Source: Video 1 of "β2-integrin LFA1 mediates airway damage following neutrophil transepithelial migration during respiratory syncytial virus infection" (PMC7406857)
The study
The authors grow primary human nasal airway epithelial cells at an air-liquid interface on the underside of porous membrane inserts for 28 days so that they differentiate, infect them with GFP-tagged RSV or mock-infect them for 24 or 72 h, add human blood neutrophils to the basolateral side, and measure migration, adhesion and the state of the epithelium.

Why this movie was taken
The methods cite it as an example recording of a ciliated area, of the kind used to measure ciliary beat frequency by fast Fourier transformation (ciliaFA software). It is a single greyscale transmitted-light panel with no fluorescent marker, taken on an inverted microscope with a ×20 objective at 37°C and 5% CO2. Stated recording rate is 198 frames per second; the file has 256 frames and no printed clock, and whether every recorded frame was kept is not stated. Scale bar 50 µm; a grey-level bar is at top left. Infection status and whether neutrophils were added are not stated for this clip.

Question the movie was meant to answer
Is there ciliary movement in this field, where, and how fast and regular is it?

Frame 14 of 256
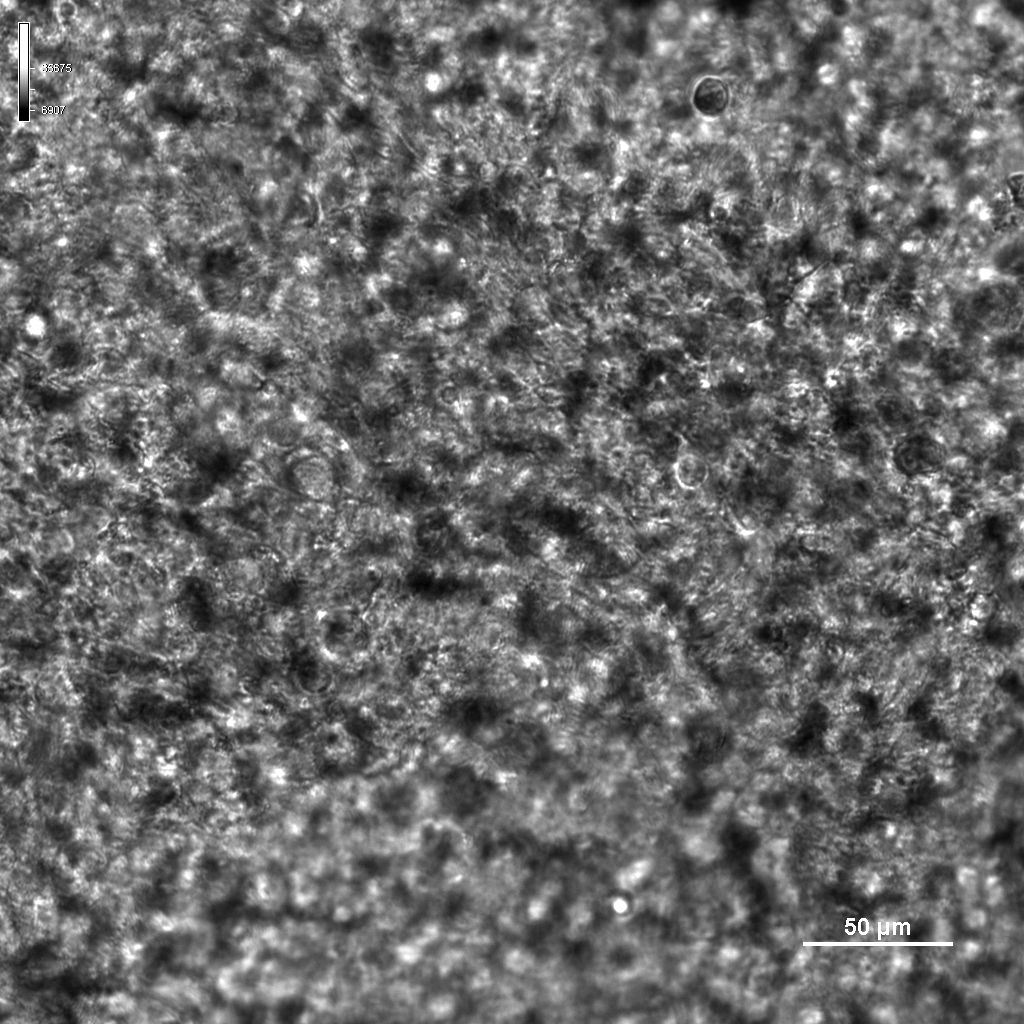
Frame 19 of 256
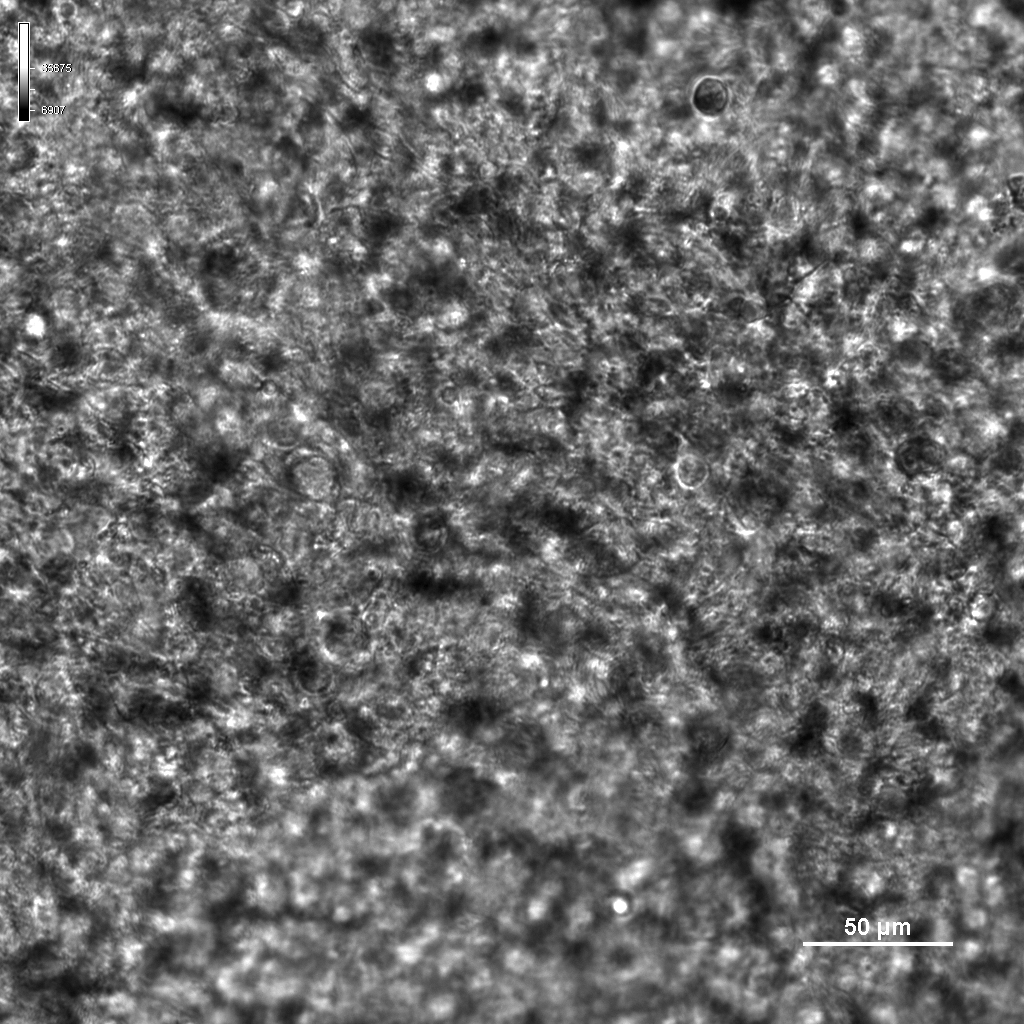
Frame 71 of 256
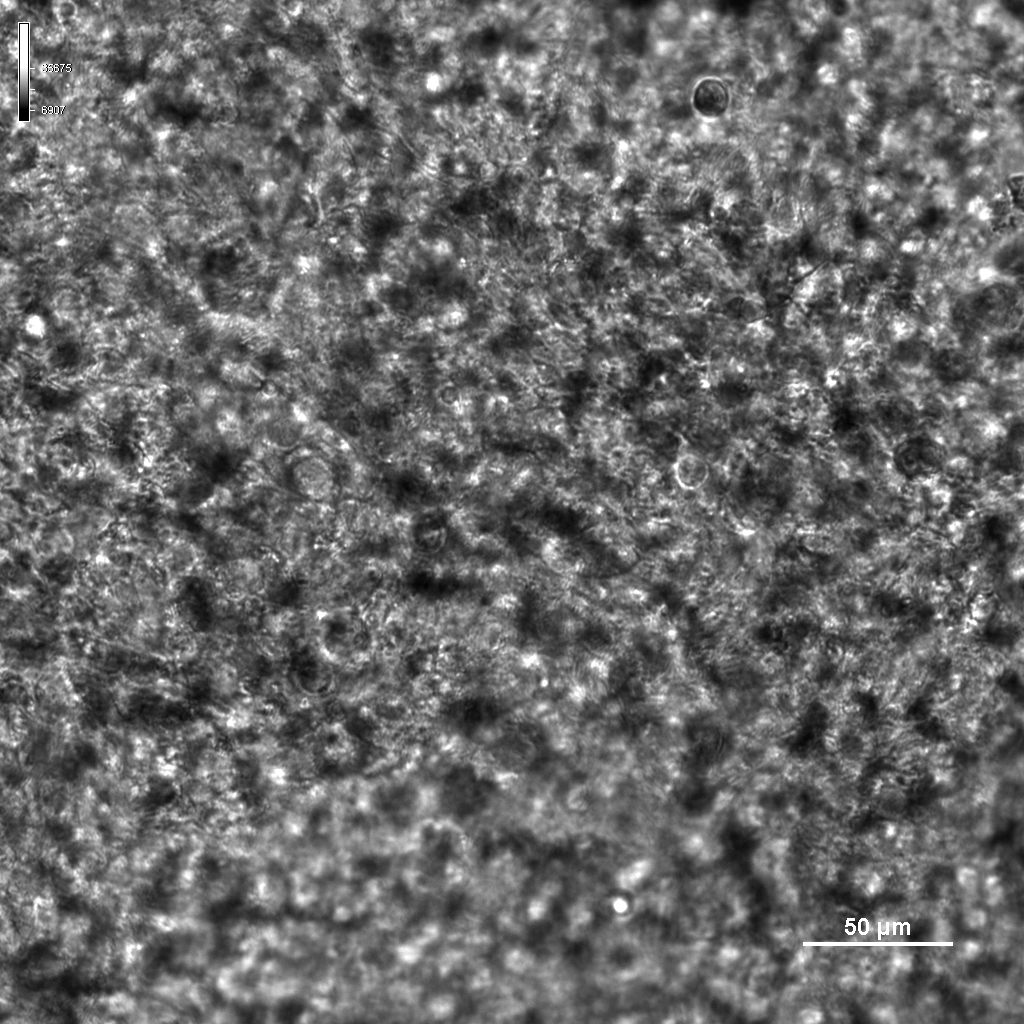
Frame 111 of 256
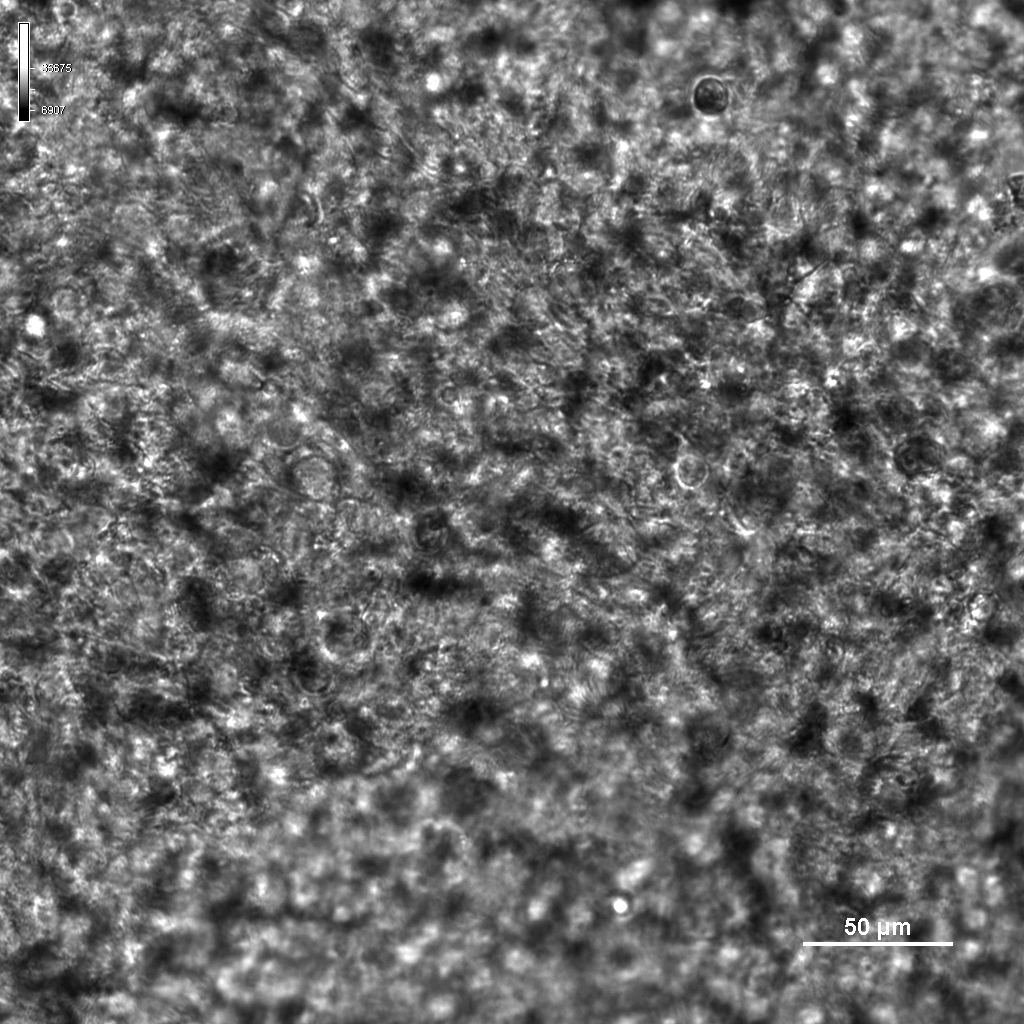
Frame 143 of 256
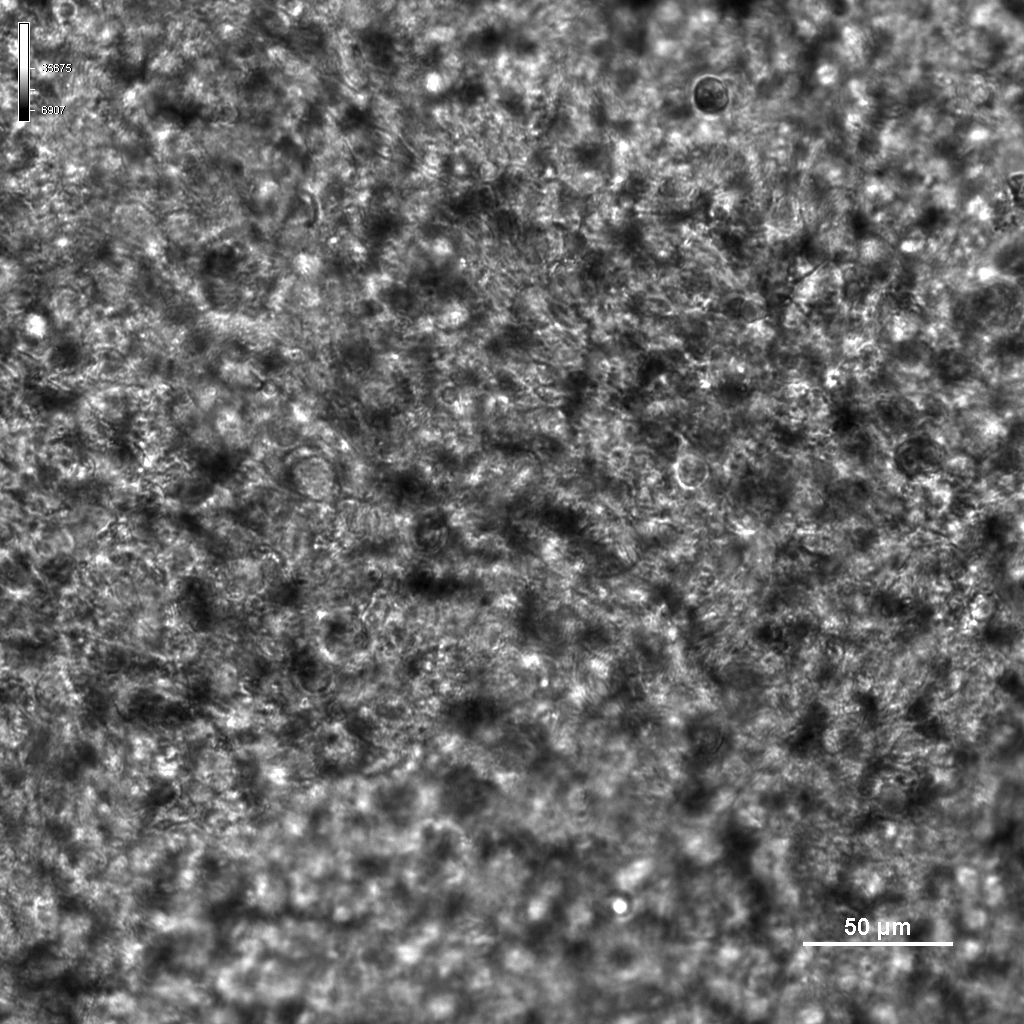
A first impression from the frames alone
A dark surface structure is displaced by several µm once per beat, with both edges moving the same way. The kymograph shows 14 repeats about 18 frames apart. At each one the upper edge of the dark band is carried several µm along the line and the lower edge shifts less in the same direction. This looks like displacement with some stretching, not only a change in opacity. The earlier notes described the slow darkening and quick recovery, but not the paired edge motion. Established: cilia have distinct power and recovery strokes and can move material that touches their tips. Inference: the structure could be a large ciliary tuft sweeping as one, or a mucus or cell-surface flap pulled by cilia that springs back. An elastic tether recoiling would give the same slow-out, fast-back waveform as two ciliary strokes, so the waveform alone does not identify a power stroke.

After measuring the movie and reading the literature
Cell-sized airway patch rocks with each ciliary beat
In one film of beating airway cilia, a cell-sized dark patch and its round neighbour shift the same way in all 14 beats seen, by roughly half a micrometre in their fine detail and about two micrometres in the darkest shading; what pushes them was not tested, but beating cilia are the likeliest cause.

The tests that would settle the cause (side view, labelled cilia or mucin, a wash) cannot be run here, and one test went against a simple reading: the disc and its neighbour move together but do not share a waveform.

What is seen: at 14 moments from frame 12 to 244, every 17.8 ± 0.9 frames (11.1 Hz at the stated rate), a dark disc of about 13 µm near the right edge changes shape and shade. Both edges of its dark band move the same way in 14 of 14 beats, and the lower edge returns faster than it goes out in 14 of 14. At the darkest contour both edges shift about 1.8-1.9 µm. Static controls stay still (0 of 14).

What is overstated: the larger upper-edge excursion depends on the grey level chosen (5.8 or 14 px), because bright bands there mostly fade while shifting only 0.2-1.3 px. The upper edge moves further than the lower in 14 of 14 beats at a bright contour but 8 of 14 at the dark one, so stretching is not supported. A gain-plus-shift fit prefers 6 px there but gets there by a jump between bands 5 px apart; I leave it ambiguous. Traceable detail moves 0.4-0.7 µm. Brightness alone fails, since an intensity-only control does not reproduce the lower-edge shift.

The first reader missed that the round cell below shifts the same way in 14 of 14 beats. Neighbouring blocks correlate 0.88-0.95 with the disc; 0 of 71 distant blocks at similar frequency reach 0.9. The disc block has the largest displacement of 625. But the neighbour's return is faster in only 8-10 of 14 beats, against 8 of 14 in a static control. That argues against a rigid raft.

My inference, at about 0.5, is that cilia passively rock this patch, with some focus or tilt change. One large tuft dragging its neighbour (0.25) and a tethered mucus flap (0.15) remain open. Whole-block asymmetry is ordinary here (1.12 against median 1.18 over 52 blocks), so waveform identifies neither power stroke nor recoil.

Repetition is not testable. Video 2 opens on this very field and is cited for rounding after neutrophils cross 72 h-infected epithelium; the clip's condition is inferred from that. The source reports only beat frequency and active area. The nearest known result, mucus lifted a few hundred nanometres per stroke, leaves only this local example as new. Interest is low.

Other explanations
1) One large ciliary tuft sweeping as a unit, dragging its neighbour: about 0.25. FOR: beat frequency; dark core moves about 1.9 µm; fast return in the disc (14 of 14, lower edge) but not the neighbour, as expected if only the disc beats. AGAINST: fine detail moves only about 0.5 µm.
2) Mucus or surface flap pulled by cilia and springing back: about 0.15. FOR: slow-out, fast-back in 14 of 14 beats. AGAINST: no flap outline seen. Untested without a wash. Waveform does not discriminate: the whole-block rise/fall ratio is 1.12 against a median of 1.18 over 52 rhythmic blocks.
3) Brightness change only: about 0.04 for the whole event, though it explains most of the upper-edge excursion. AGAINST: an intensity-only control leaves the lower ridge at 428.9, real trough 427.4, and gives zero 2-D shift.
4) Drift, vibration, lamp flicker, splices: <0.01. Control moves in 0 of 14 beats; other patches beat at other frequencies.
The remaining probability is for causes not listed.

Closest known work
NEAREST, opened: PMC3553101, micro-OCT of human bronchial cultures: cilia tips lift nearby mucus by a few hundred nanometres during the effective stroke. Same: surface material displaced sub-micrometre per beat. Differs: side view, mucus. Left as new: only that here, in one place in one clip, two round profiles seen from below shift together.
PMC5510807 (opened): human nasal cilia, beat amplitude, bead motion, two-stroke beat; edge view, free beads.
PMC3562218 (opened): power and recovery stroke durations of single nasal cilia.
PMC9060506 (opened): elastic mucus strands recoil in cystic fibrosis pigs, over centimetres and seconds, not per beat.
PMC5928117 (abstract only): earlier neutrophil/RSV migration model.
PMC6197291 (abstract only): bead on a single tracheal cilium keeps asymmetric strokes under load.
Seven title/abstract searches found no paper on round epithelial profiles rocking in phase; a limited search.

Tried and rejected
Rigid tracking of the disc interior gave a 5 px shift with match only 0.69, not trusted. A time-reversed reference as coherence null failed: both signals are narrow-band; replaced by 71 distant blocks of similar frequency. A template survey of all blocks returned no output; replaced by gradient-based displacement. Greedy ridge following hopped between neighbouring bands (-4 to -8 px), discarded. Following the object through Video 2 failed. A single rigid raft was considered and weakened by the neighbour's symmetric return.

